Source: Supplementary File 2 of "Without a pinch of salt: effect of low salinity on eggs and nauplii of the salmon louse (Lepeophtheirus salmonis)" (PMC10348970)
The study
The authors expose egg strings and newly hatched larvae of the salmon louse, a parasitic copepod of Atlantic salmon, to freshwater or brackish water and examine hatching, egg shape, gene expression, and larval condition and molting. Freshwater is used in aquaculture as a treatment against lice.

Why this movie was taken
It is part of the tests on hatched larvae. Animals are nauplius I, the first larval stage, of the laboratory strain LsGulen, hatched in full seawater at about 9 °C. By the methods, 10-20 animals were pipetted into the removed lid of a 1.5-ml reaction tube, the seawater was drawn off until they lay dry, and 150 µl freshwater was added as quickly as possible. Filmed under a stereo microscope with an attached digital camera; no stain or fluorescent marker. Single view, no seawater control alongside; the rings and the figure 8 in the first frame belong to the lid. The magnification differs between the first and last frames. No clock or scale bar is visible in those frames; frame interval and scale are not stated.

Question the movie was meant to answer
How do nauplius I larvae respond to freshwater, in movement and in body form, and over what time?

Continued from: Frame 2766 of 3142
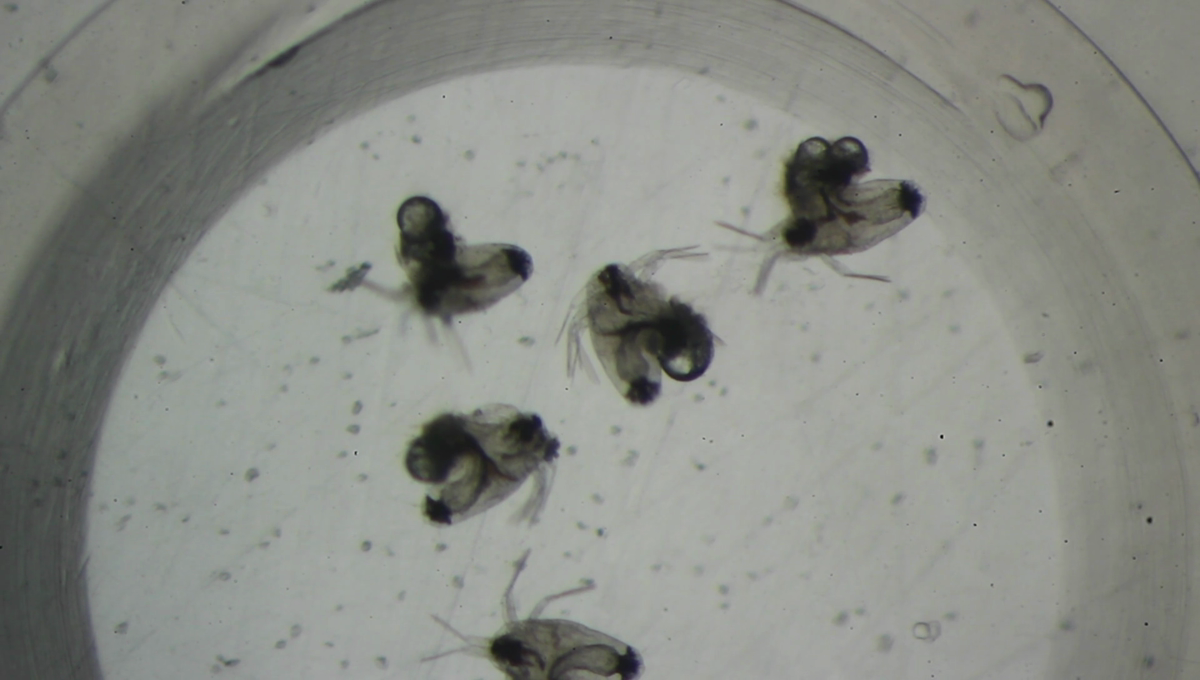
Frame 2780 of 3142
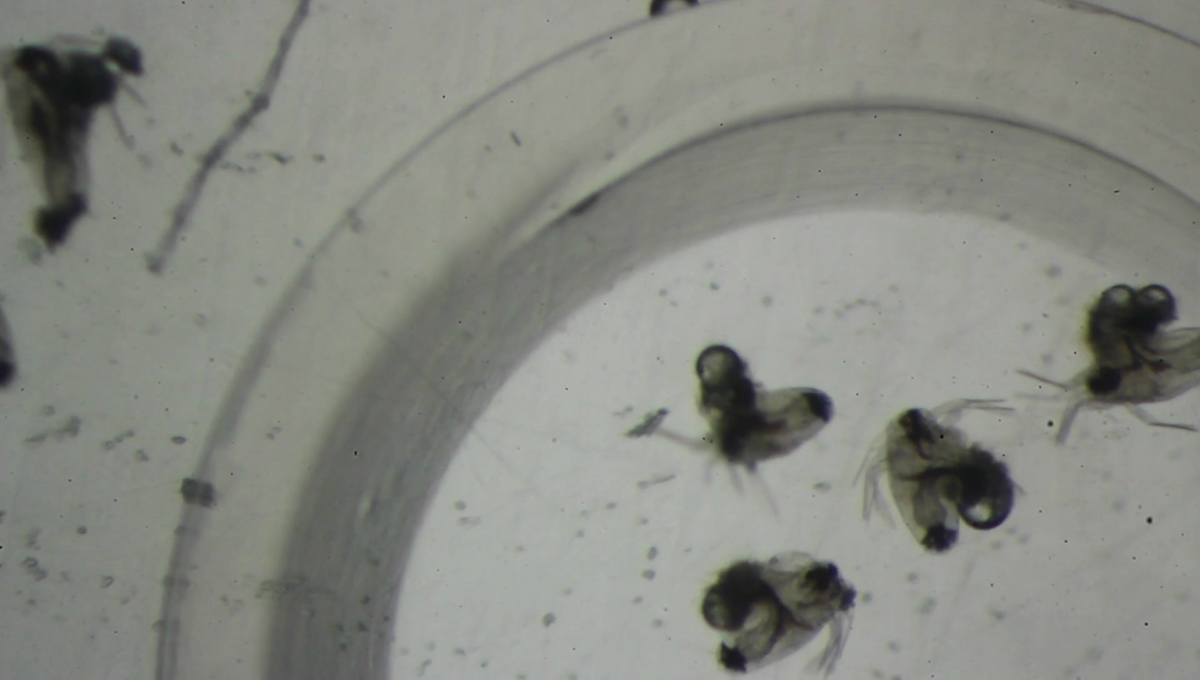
Rupture is not confined to the larvae over the central disc: as the view moves outward, a nauplius beyond the lid ring also proves to have a failed body wall. Dark tissue protrudes from its flank near the front, beside the limb bases, and ends in a small rounded mass, while its rear half remains narrow with a dark tip. This is the same lateral site as in the disc larvae, so it strengthens the case for a shared weak region and makes a purely local cause less likely. It was out of view when it burst, so its timing is unknown, and the protrusion is probably, but not certainly, herniated gut. Another larva is too cut off to judge.

The disc larvae still in view show no new response. They keep their spacing, limb postures and vesicle sizes, moving only in step with the lid marks. That they stay put while the lid or view is shifted suggests they are resting passively on the floor.

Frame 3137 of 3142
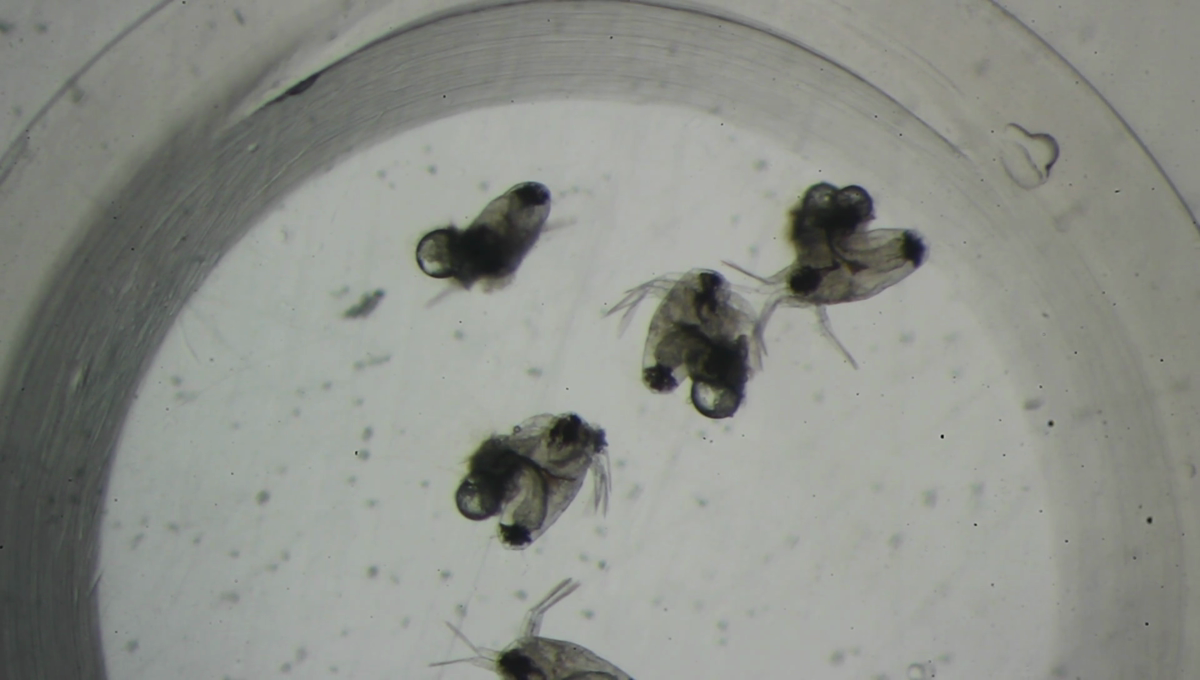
Rupture now looks like the near-universal outcome in this batch. As the view sweeps around the lid, roughly ten nauplii beyond the central disc come into sight, and every one seen clearly has dark tissue or rounded, clear-centred vesicles outside its body, mostly beside the limb bases; one carries a cluster of small vesicles near the front. Osmotic water entry has thus probably overcome the cuticle at a similar weak region in larva after larva, although these bursts were not filmed.

The larva at the lower edge now shows vesicles on its previously hidden flank, so its rupture, left as probable, is confirmed.

Back over the disc, three larvae have turned by different amounts, two one way and one the other, with no stroke seen. Fluid moving as the lid was shifted probably turned them passively. Most vesicles persist with little change in size. No swimming appears anywhere, and nothing suggests recovery. Without a seawater control, handling may still have contributed to the early loss of swimming.

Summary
Nauplius I salmon lice are small, yolk-fed larvae in a thin, flexible cuticle. In freshwater, water probably enters by osmosis, and salts leak out, faster than they can correct. The drained larvae (frame 1) were flooded and separated by frame 127. From frame 253 they showed no sustained swimming. Isolated limb strokes and small jerks continued, the last complete stroke found at about frame 553. The bodies stayed slim through frame 547, then broadened steadily at constant length, almost only in the front half: by frame 1405 one larva's head end was about a fifth wider and its rear half unchanged. The five larvae over the disc burst through the flank at about frames 1203, 1410, 1475, 1492 (first inferred, confirmed late) and 1972. Dark tissue and clear vesicles, probably herniated gut, came out beside or behind the limb bases. The last larva had already leaked dark head tissue at a front corner from about frame 1945. Single limbs then folded or reopened slowly. By frame 3137 all five had ruptured, as had every clearly seen larva beyond the disc.

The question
The movie answers partly. It shows the change in body form clearly: slim larvae (frame 442) swell (939, 1408), burst one after another and do not recover (2206, 3137). Sustained swimming is absent from about frame 253, before visible swelling, but no swimming was established beforehand, so its loss is inferred. Drying and pipetting could have contributed, and without a seawater control freshwater cannot be isolated as its cause. Swelling followed by rupture points strongly to osmotic water entry. The timing is firm only in frames. The pipette is in view for only about 45 frames, so the film may run near ordinary video rate; if it does throughout, swelling took tens of seconds and all five bursts fell within little more than a minute of flooding. That is a guess. In other work, free-swimming copepodids, a later stage, also die fast in dilute water: over half within 3 hours at 12 ppt or below (PMC6502938).

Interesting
Larvae tear at a similar lateral site, beside or just behind the limb bases, within the front half that swells while the rear half does not. The cuticle may be thinner or more flexible there, with gut pushed out through it. I am fairly sure of the shared site, moderately sure that the vesicles are gut. Sections or electron microscopy of swollen larvae, and a dye marking the gut, would test both.

Single limbs fold, reopen and sometimes fold again, slowly and one way, long after rupture, unlike the quick forward-and-back strokes seen before swelling. Surviving muscle may contract and relax as its salt balance fails; passive rolling explains some cases. I am moderately sure. Calcium imaging, or comparison with larvae killed or muscle-blocked before rupture, would test this.

Neighbouring larvae burst at widely different times, although all were flooded together. Cuticle strength, permeability or age since hatching may differ. The spread is certain, its cause a guess. In the one long-lasting larva that could be measured, widening went on at a nearly steady rate, so bursting may depend on how much stretch each cuticle withstands. Tracking width and burst time in larvae of known age, across graded salinities, would test this.

